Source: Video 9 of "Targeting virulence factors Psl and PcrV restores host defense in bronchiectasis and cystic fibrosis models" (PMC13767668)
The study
The authors put Pseudomonas aeruginosa embedded in agarose beads into the lungs of mice as a model of persistent, biofilm-associated infection, film immune cells in the living lung by intravital microscopy, and test an antibody against two bacterial virulence factors.

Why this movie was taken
It is one of a series filming neutrophils at different times after bead infection, from 15 minutes to 7 days; this one covers 3 to 6 hours. The mice are Catchup mice, whose neutrophils express tdTomato under the Ly6G promoter (red). The bacteria in the beads are green; places where red and green overlap can look yellow. Anaesthetised, ventilated mice were imaged through a window in the chest with a spinning-disk confocal microscope and 10x objective, as z-stacks 50 µm deep in 5 µm steps. Single panel. The printed clock runs from 0 to 3 h, so 0 is about 3 h after infection; the frame interval is not stated. Scale bar 100 µm.

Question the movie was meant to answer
How do neutrophils in the lung behave, in number, position and movement, relative to a bacterial bead during this period?

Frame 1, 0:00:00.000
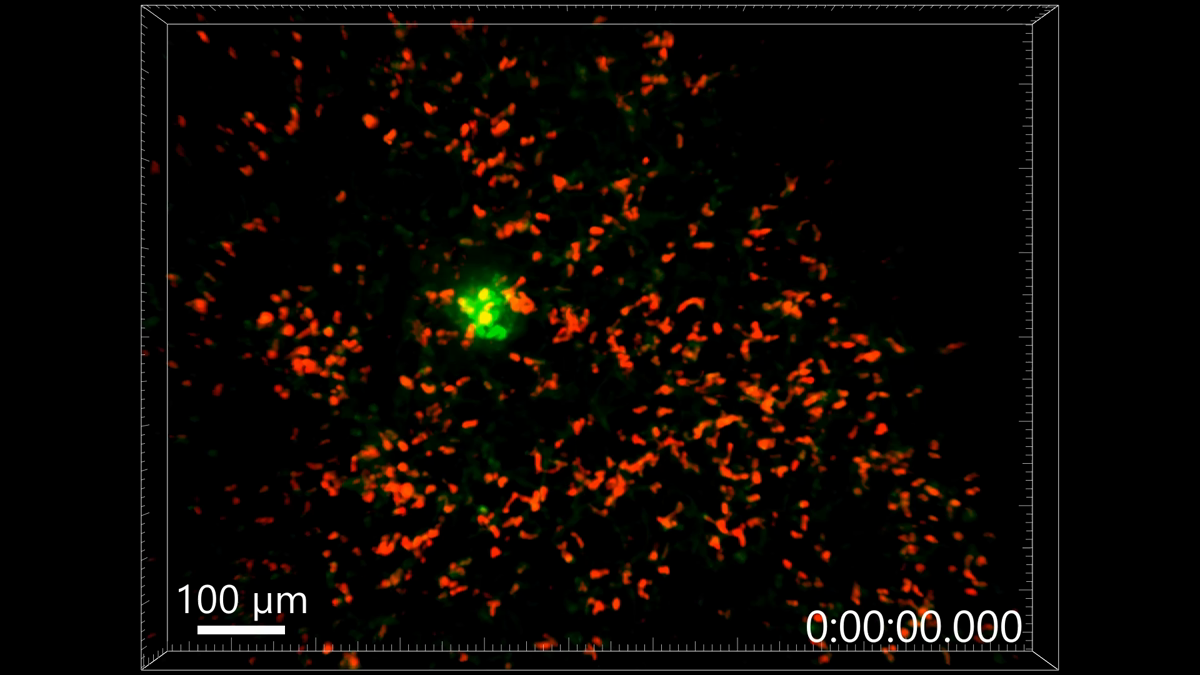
Neutrophils have already flooded this patch of living lung, about 3 h after the bead arrived, but only a small fraction of them have reached the bacteria. The lung normally holds a large reserve of neutrophils slowed in its alveolar capillaries, which are under 5 µm wide, so the cells must deform to pass (PMC12126238). When epithelium and resident macrophages sense *Pseudomonas*, chemokines and bacterial products are known to make neutrophils adhere, crawl, cross into the airspaces and sometimes swarm. Bacteria held in agarose are hard to engulf, so neutrophils must surround or invade the cluster rather than simply swallow it.

Here hundreds of tdTomato-expressing neutrophils are spread through the tissue, many of them elongated or bent, as expected of cells squeezed in capillaries or crawling; a still image cannot separate the two. The bacteria form one compact cluster roughly 65 µm across. A handful of neutrophils abut it, including a clump on one flank, and several overlap it. Those cells may be in contact with bacteria or have ingested some, though overlap in a 50-µm-deep projection could also mean one lies above the other. Around this core the tissue is fairly sparse, with denser groups farther out, so no closed neutrophil shell exists yet. The coming three hours test whether the distant cells converge, hold position or leave.

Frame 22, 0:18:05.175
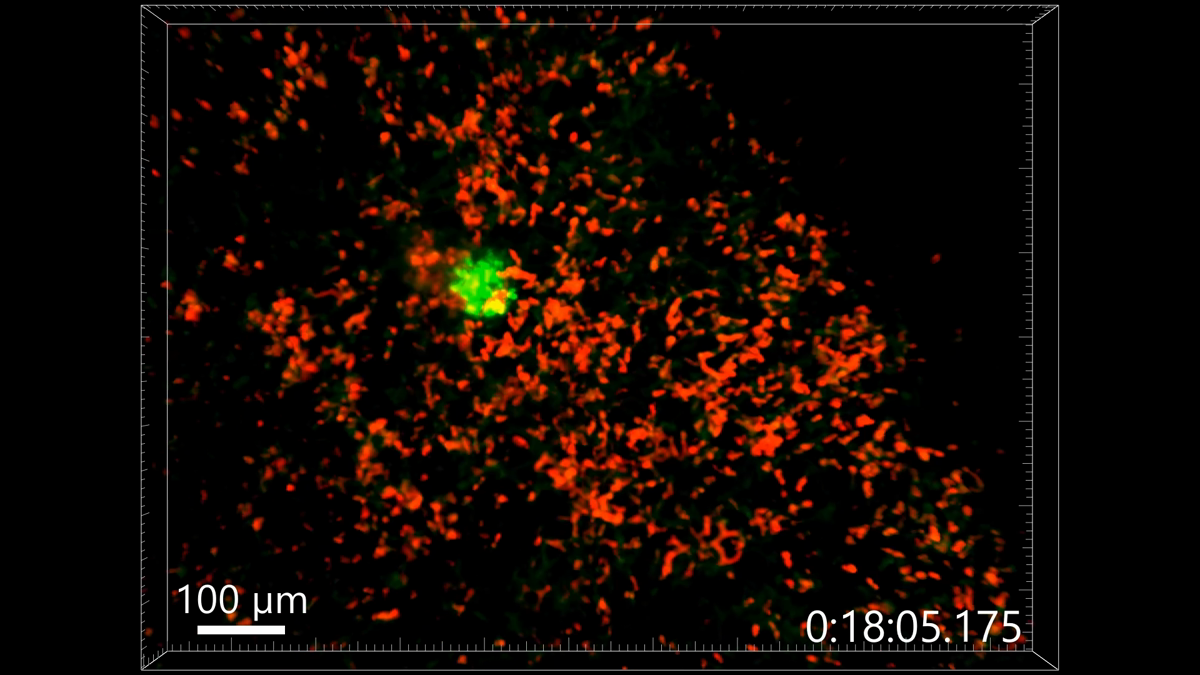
Neutrophils are accumulating across the whole patch and starting to mass against the bacteria, so recruitment is still rising. Over 18 minutes the tissue fills progressively, including the sparse zone between the bacteria and the denser groups farther out, and the area occupied by neutrophils rises from about 8% to 14%. This is too fast for new neutrophils to be made, so the extra cells probably come from blood and arrest in the capillaries, joined by cells crawling in from nearby. The bead itself shifts by about 25 µm and a different pattern of bacteria comes into view, so a change of depth probably adds some cells. Many neutrophils now form chains and curved rows around dark gaps about as wide as alveoli, suggesting that much of the build-up still lies in or along alveolar walls.

Beside the bacteria, a hazy neutrophil group appears by about 9 minutes and grows on one flank, while cells also pack the opposite side. This could be early swarming, but the shell remains open. Overlap with bacteria shifts between sites without steadily increasing, and the cluster persists, so there is no sign of clearance.

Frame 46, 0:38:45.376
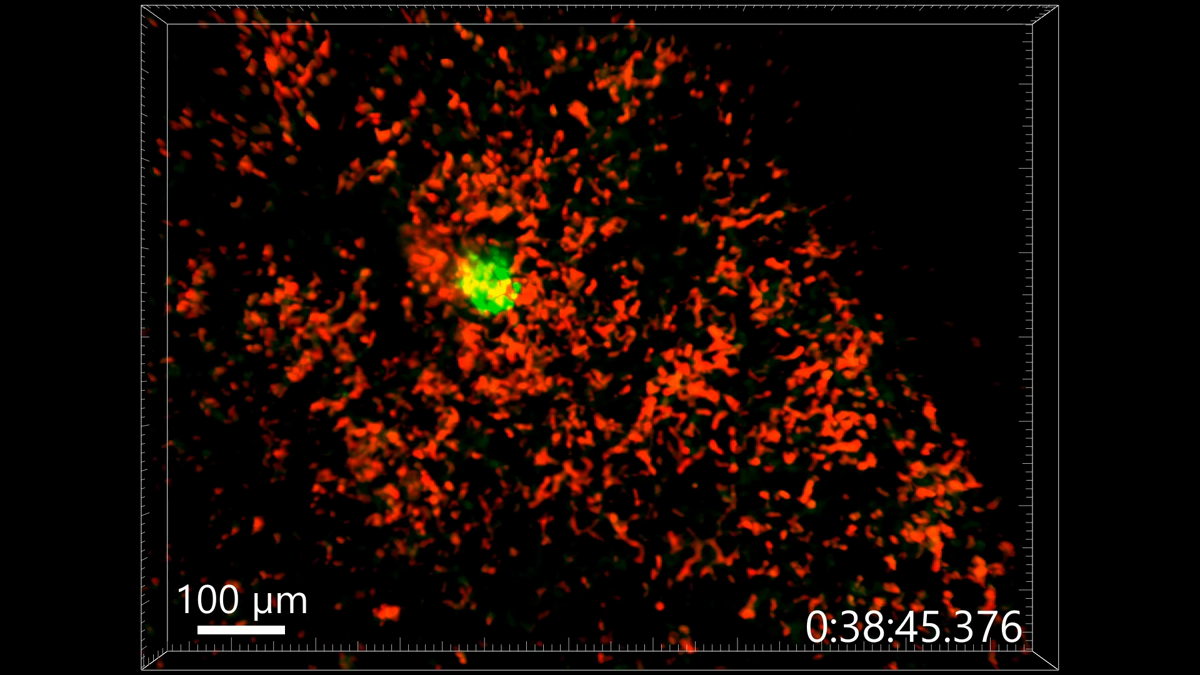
Neutrophils are now concentrating around the bacteria and apparently reaching into the cluster, so general recruitment is turning into a local attack. The group on one flank grows denser, and cells thicken on the two sides next to that flank, though a neutrophil-poor gap beyond it keeps the ring incomplete. Overlap with bacteria, which earlier only shifted between sites, rises from about 28 minutes and now spans much of the cluster's middle. Neutrophils are probably covering or penetrating the bead surface and perhaps taking up accessible bacteria, although cells lying at another depth would look similar. In other tissues, engaged neutrophils release leukotriene B4 and chemokines that draw in more cells (PMC9038224), and such relay could be operating here.

Convergence is only partial. Some 260 µm away, toward the lung's outer edge, neutrophils gather into a separate dense band by about 32–35 minutes, and it persists, suggesting local capillary retention or secondary attractant sources. The bacterial cluster stays compact, so clearance is not evident.

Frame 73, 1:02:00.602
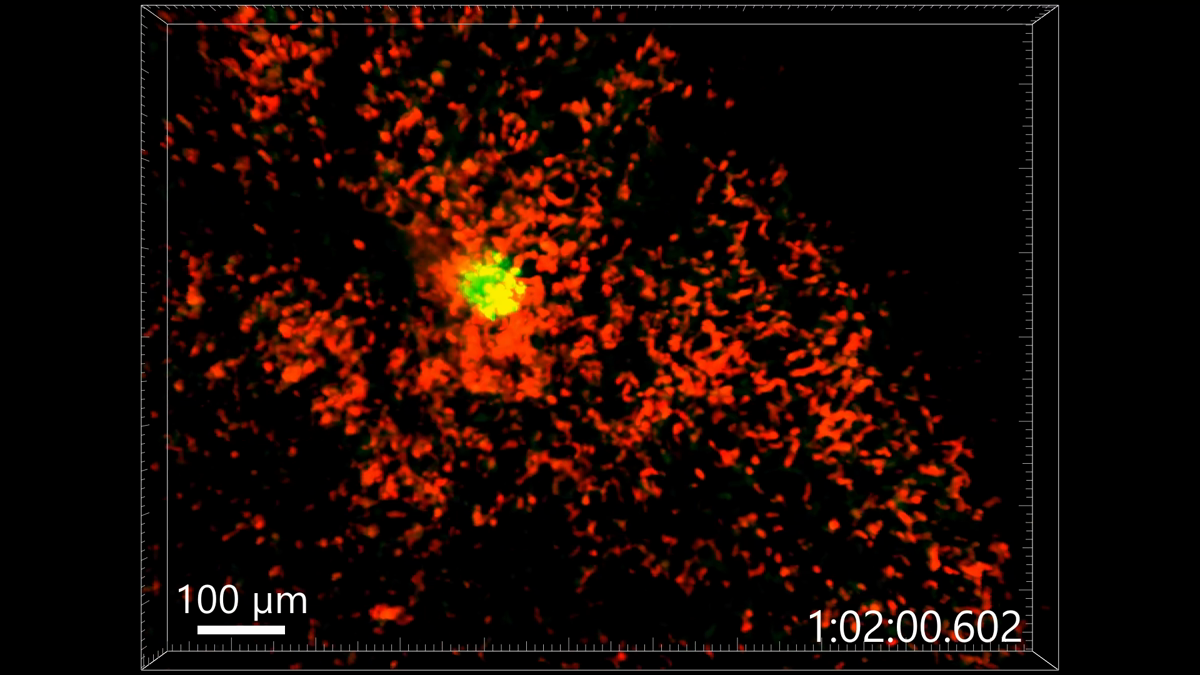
Neutrophils are now packing into a dense cluster against the bacteria, consistent with swarm-like accumulation. The main growth has moved from the original flank, whose group stays hazy and partly fades, to the adjacent side. There, cells that loosely bordered a darker, alveolus-sized gap at about 46 minutes fill it in from about 50 minutes, and by 62 minutes they form a nearly continuous mass roughly 100 µm across. Neutrophils have probably left the capillaries and entered an airspace, though without vessel or epithelial labels this is a guess.

Overlap with bacteria doubles, spreading from the middle to about three quarters of the cluster, strongest on the side facing this mass, which favours contact or uptake over chance overlay. The bacterial cluster keeps its size, so clearance is not evident.

Farther out, neutrophils thin in patches, but the separate band holds, and a second group thickens about 200 µm away, across the gap beyond the first flank. Some cells may have been drawn inward from the thinning patches, but return to the circulation or a depth shift could also contribute. That gap remains neutrophil-poor.

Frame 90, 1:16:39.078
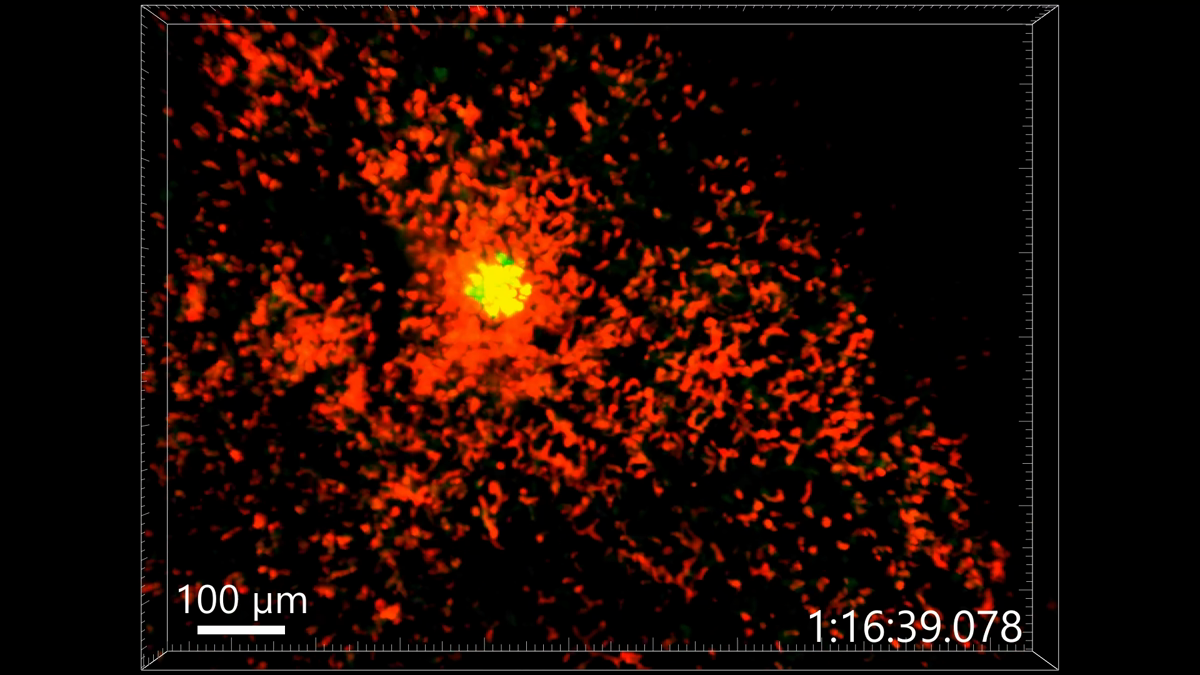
Neutrophils are closing the gaps around the bacteria, turning a lopsided accumulation into a nearly continuous cuff. The mass that filled the neighbouring dark gap persists and now merges with cells on the other sides. The first flank also regains density close to the bacteria, so its earlier fading was not a lasting retreat. Single cells become hard to distinguish near the core, as in swarm centres in other tissues, where arriving neutrophils slow and pack together.

Overlap with bacteria spreads fastest by about 69 minutes, then levels off, leaving only small neutrophil-free patches at the rim. Neutrophils probably now cover most of the bead surface, perhaps with some uptake, but dense cells above and below would add to this overlap. The bacterial cluster keeps its size, suggesting containment more than clearance.

Farther out, neutrophils also fill sparse tissue beyond the main mass and bunch more tightly about 200 µm away, across the persistent gap. Tissue toward the lung's outer edge keeps about the same density, so the cuff is not visibly drawing down that population, and retention still competes with convergence.

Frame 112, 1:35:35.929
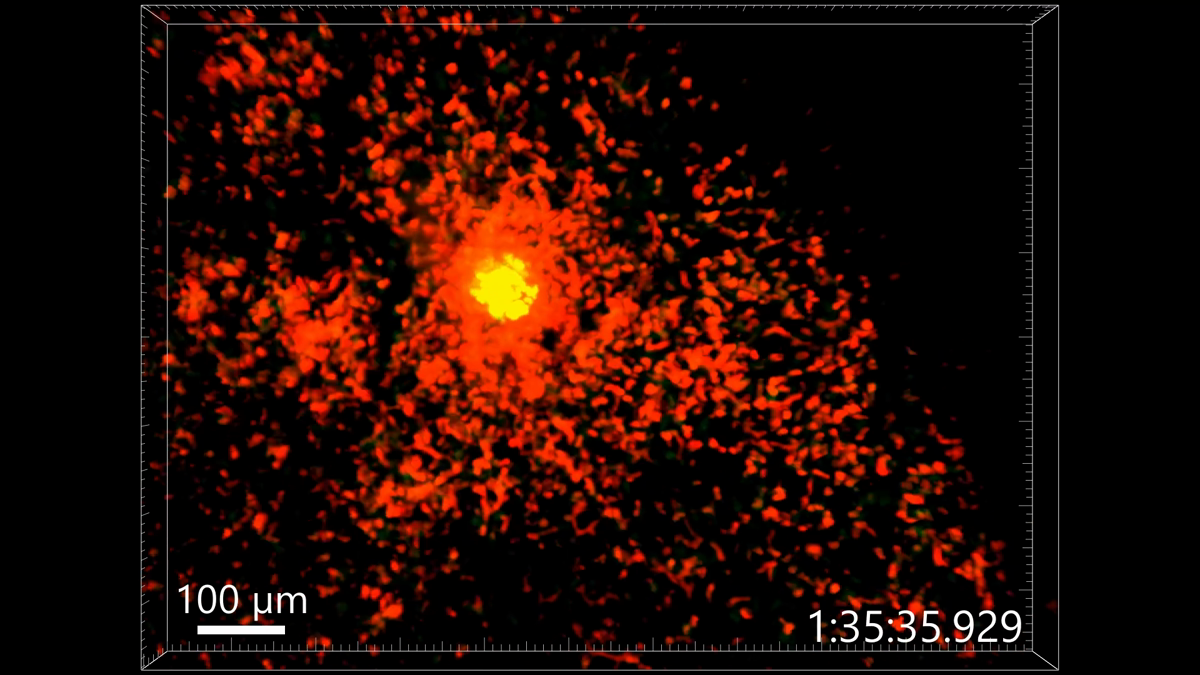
Neutrophils have now closed the cuff around the bacteria, and the swarm-like centre is both packing and still growing, from about 145 to 165 µm across. The neutrophil-free patches at the bacterial rim mostly disappear by about 1:23, and the last remnants are lost by 1:36, so tdTomato signal overlaps essentially the whole cluster. The surrounding cells merge into a compact mass, consistent with arriving neutrophils stopping and packing together, although the mass now nears the brightest level the display can show, which also hides cell outlines. Once overlap is complete it cannot report further uptake, and in this projection a covered bead would look the same as an invaded one. The bacterial cluster does not shrink, which still favours containment over clearance.

Neutrophils also thicken in the tissue just beyond the main mass, notably from about 1:30, so supply to the region continues, probably from the blood as well as neighbouring capillaries. The gap beyond the first flank narrows only at the end, so this could be entry of cells or a small depth shift. The separate group about 200 µm away persists, showing that many neutrophils remain outside the central swarm.

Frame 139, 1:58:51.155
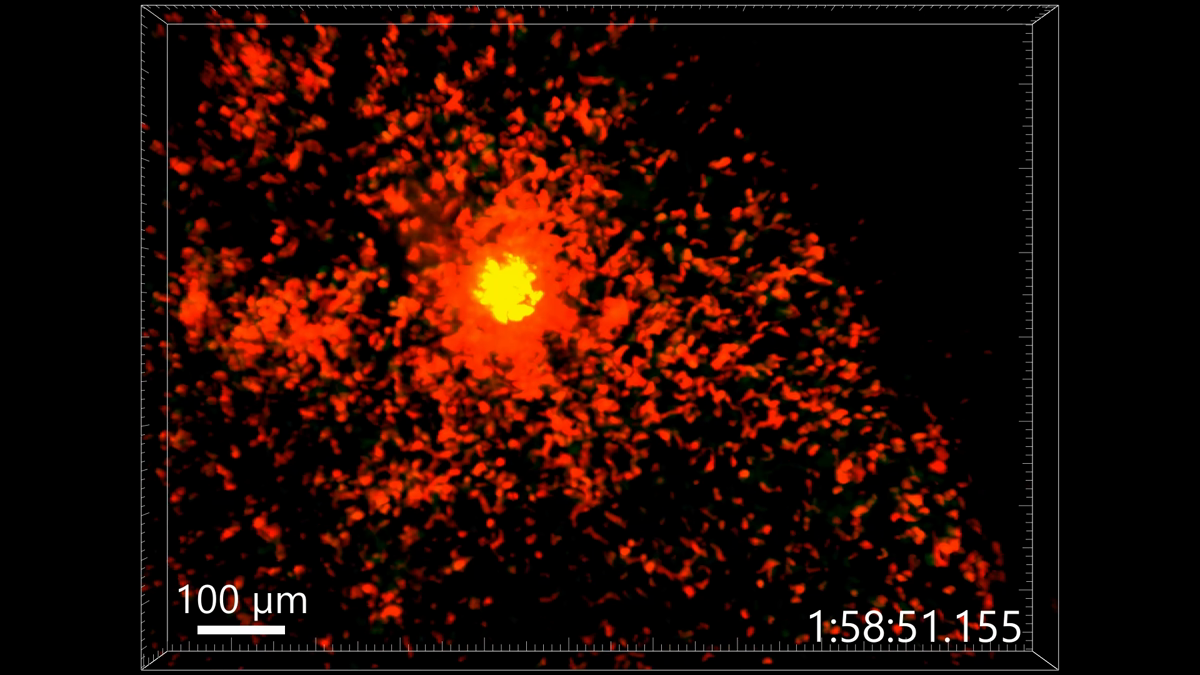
The neutrophil swarm has reached a plateau: its centre holds a compact cuff about 150–200 µm across, with little outward growth. tdTomato signal overlaps the whole bacterial cluster throughout, and the cuff's edge shifts as small openings beside it fill and reappear. This fits a balance in which arriving neutrophils are retained while others probably leave, die or move in depth, but single cells cannot be followed in the packed centre. In other tissues, neutrophils desensitise their own receptors to swarm attractants, which limits swarm size; a similar brake could act here. The bacterial cluster does not shrink, so there is still no sign of clearance.

Outside the cuff, neutrophils rearrange more than they accumulate. Those between the swarm and the lung's outer edge become somewhat sparser, while the separate group across the gap spreads into a broader band by about 1:59. Its near edge approaches the cuff, partly narrowing the gap, perhaps by local crawling or new capillary arrest, although a slight depth shift remains possible.

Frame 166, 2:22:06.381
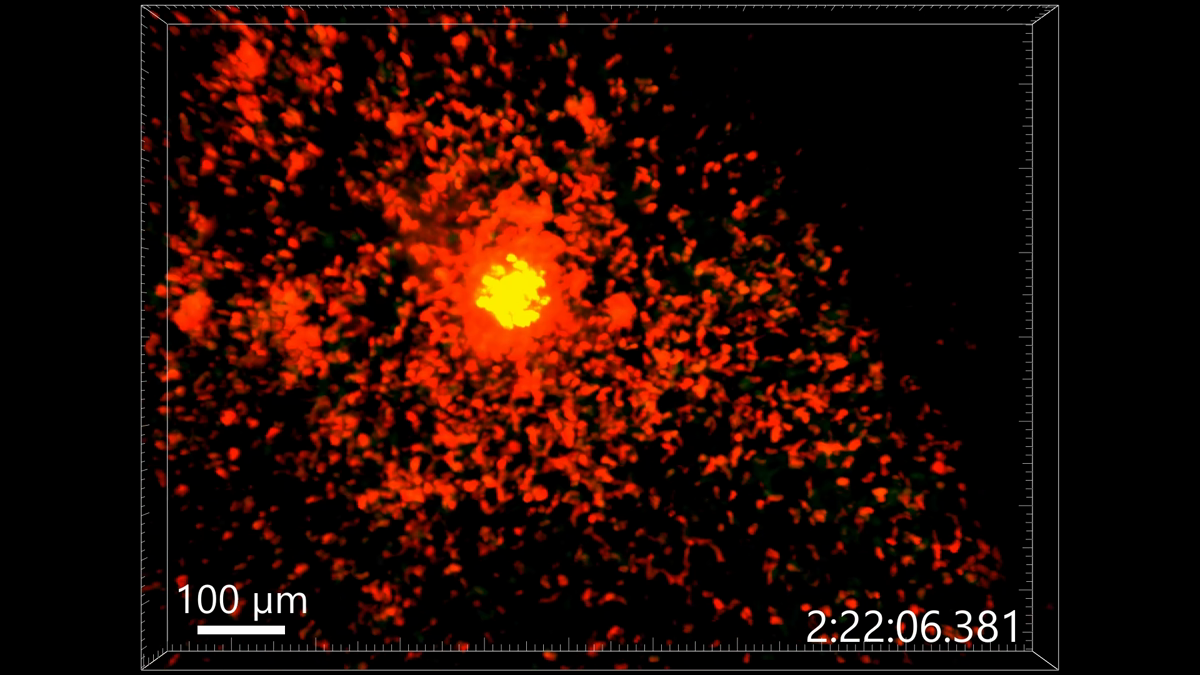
The neutrophil swarm is holding its plateau and rounding up: the cuff still covers an area about 160 µm across, but its ragged extension on one side partly draws in or breaks into separate cells by 2:22. Arrivals and losses at the centre are probably still roughly balanced, while neutrophils become somewhat denser in the tissue 150–250 µm from the bacteria, so supply to the neighbourhood has not stopped.

The bacterial cluster, still fully overlapped by tdTomato, is not being cleared. It widens slightly, from about 73 to 76 µm, and from about 2:08 one lobe of its rim becomes more distinct. Bacterial growth, outward displacement by neutrophils carrying bacteria, or a depth or brightness change could each explain such a small change.

Farther out, neutrophils regroup. The band across the gap loosens into smaller knots with scattered cells between, while a compact clump about 40 µm wide becomes distinct just outside the cuff on the opposite side, perhaps a minor secondary swarm. Cells near the lung's outer edge hold about the same density, so the wider infiltrate is redistributing rather than collapsing uniformly onto the bead.

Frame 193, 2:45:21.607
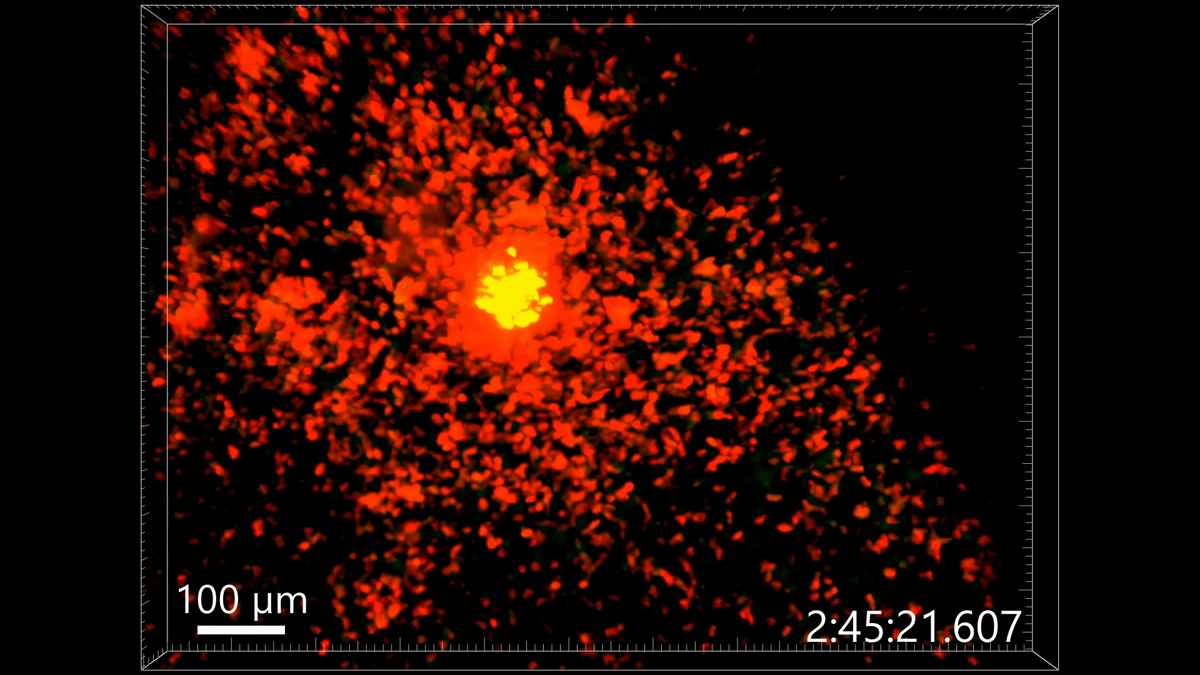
The neutrophil swarm holds its size while neutrophils fill in the tissue around it. The cuff stays about 160–170 µm across, but part of the long-standing neutrophil-poor gap beyond the first flank fills by about 2:34 and stays filled, so the swarm is no longer bordered by an almost empty space there. New arrest in capillaries, crawling into an airspace or a slight depth shift could each do this. The inner zone remains smooth, without single-cell outlines; tight packing would explain it, but most of its tdTomato signal is at the display's maximum, so it gives little evidence of cell death or of further packing.

The bacterial cluster holds at about 75 µm, so its slight widening has not continued and sustained rapid growth gains no support. One small bacteria-positive spot, a rim lobe before, stands clear of the cluster from about 2:34. A neutrophil may be carrying bacteria outward, or a microcolony may have become resolvable, but it travels less than about a cell's width.

Farther out, the knots across the gap regather into a denser clump, the small clump beside the cuff persists, and another group forms in distant tissue. Local retention thus still competes with the main swarm, and clearance is not evident.

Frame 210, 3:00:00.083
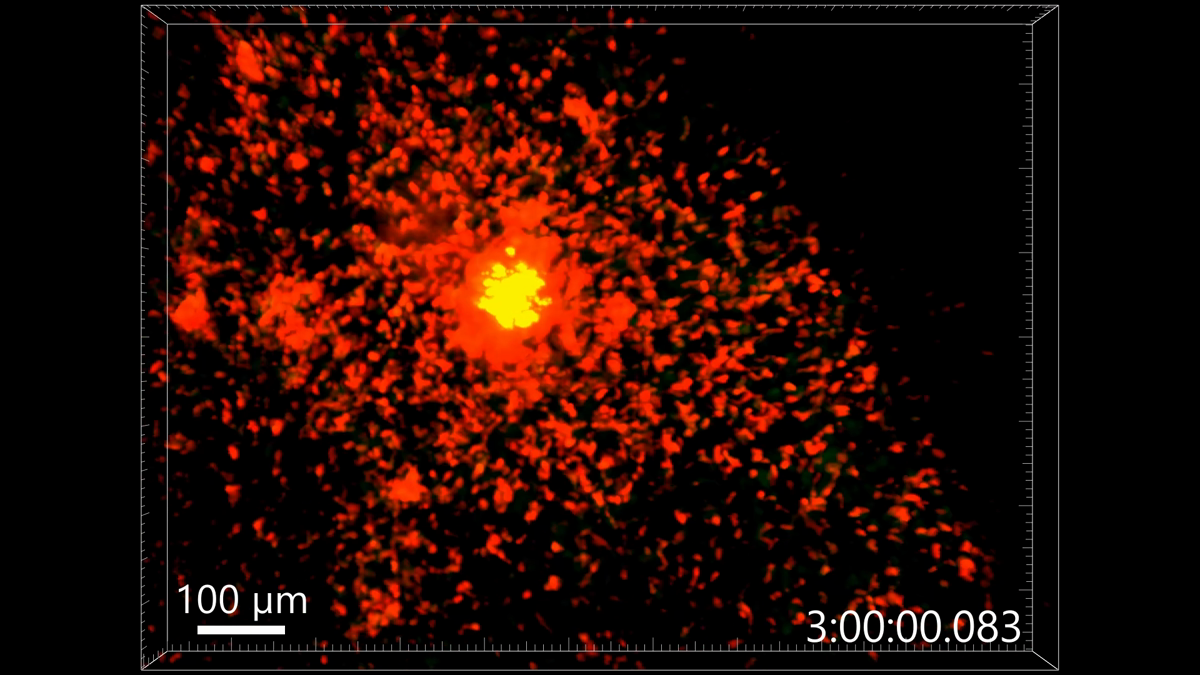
The neutrophil swarm ends the recording in a standoff, about 6 h after infection: the bacteria are encased but not visibly cleared. The cuff stays about 160 µm across, with an inner zone too bright to resolve single cells, while the bacterial cluster holds at about 75 µm, still overlapped by tdTomato. The bacteria-positive spot beside the cluster stays in place, which weakens my idea of a neutrophil carrying bacteria outward and fits a fixed microcolony or a stopped cell better. Agarose probably limits engulfment, but unchanged size cannot reveal whether bacteria inside are being killed.

Around the cuff, neutrophils keep redistributing. The clump across the gap loosens slightly while scattered cells occupy more of the space between it and the cuff, and another small group becomes compact farther out. Local crawling or capillary retention could explain this, with a slight depth shift contributing. Neutrophils remain abundant throughout the patch, with no clear net gain or loss, so the wider infiltrate has neither resolved nor fully converged on the bead.

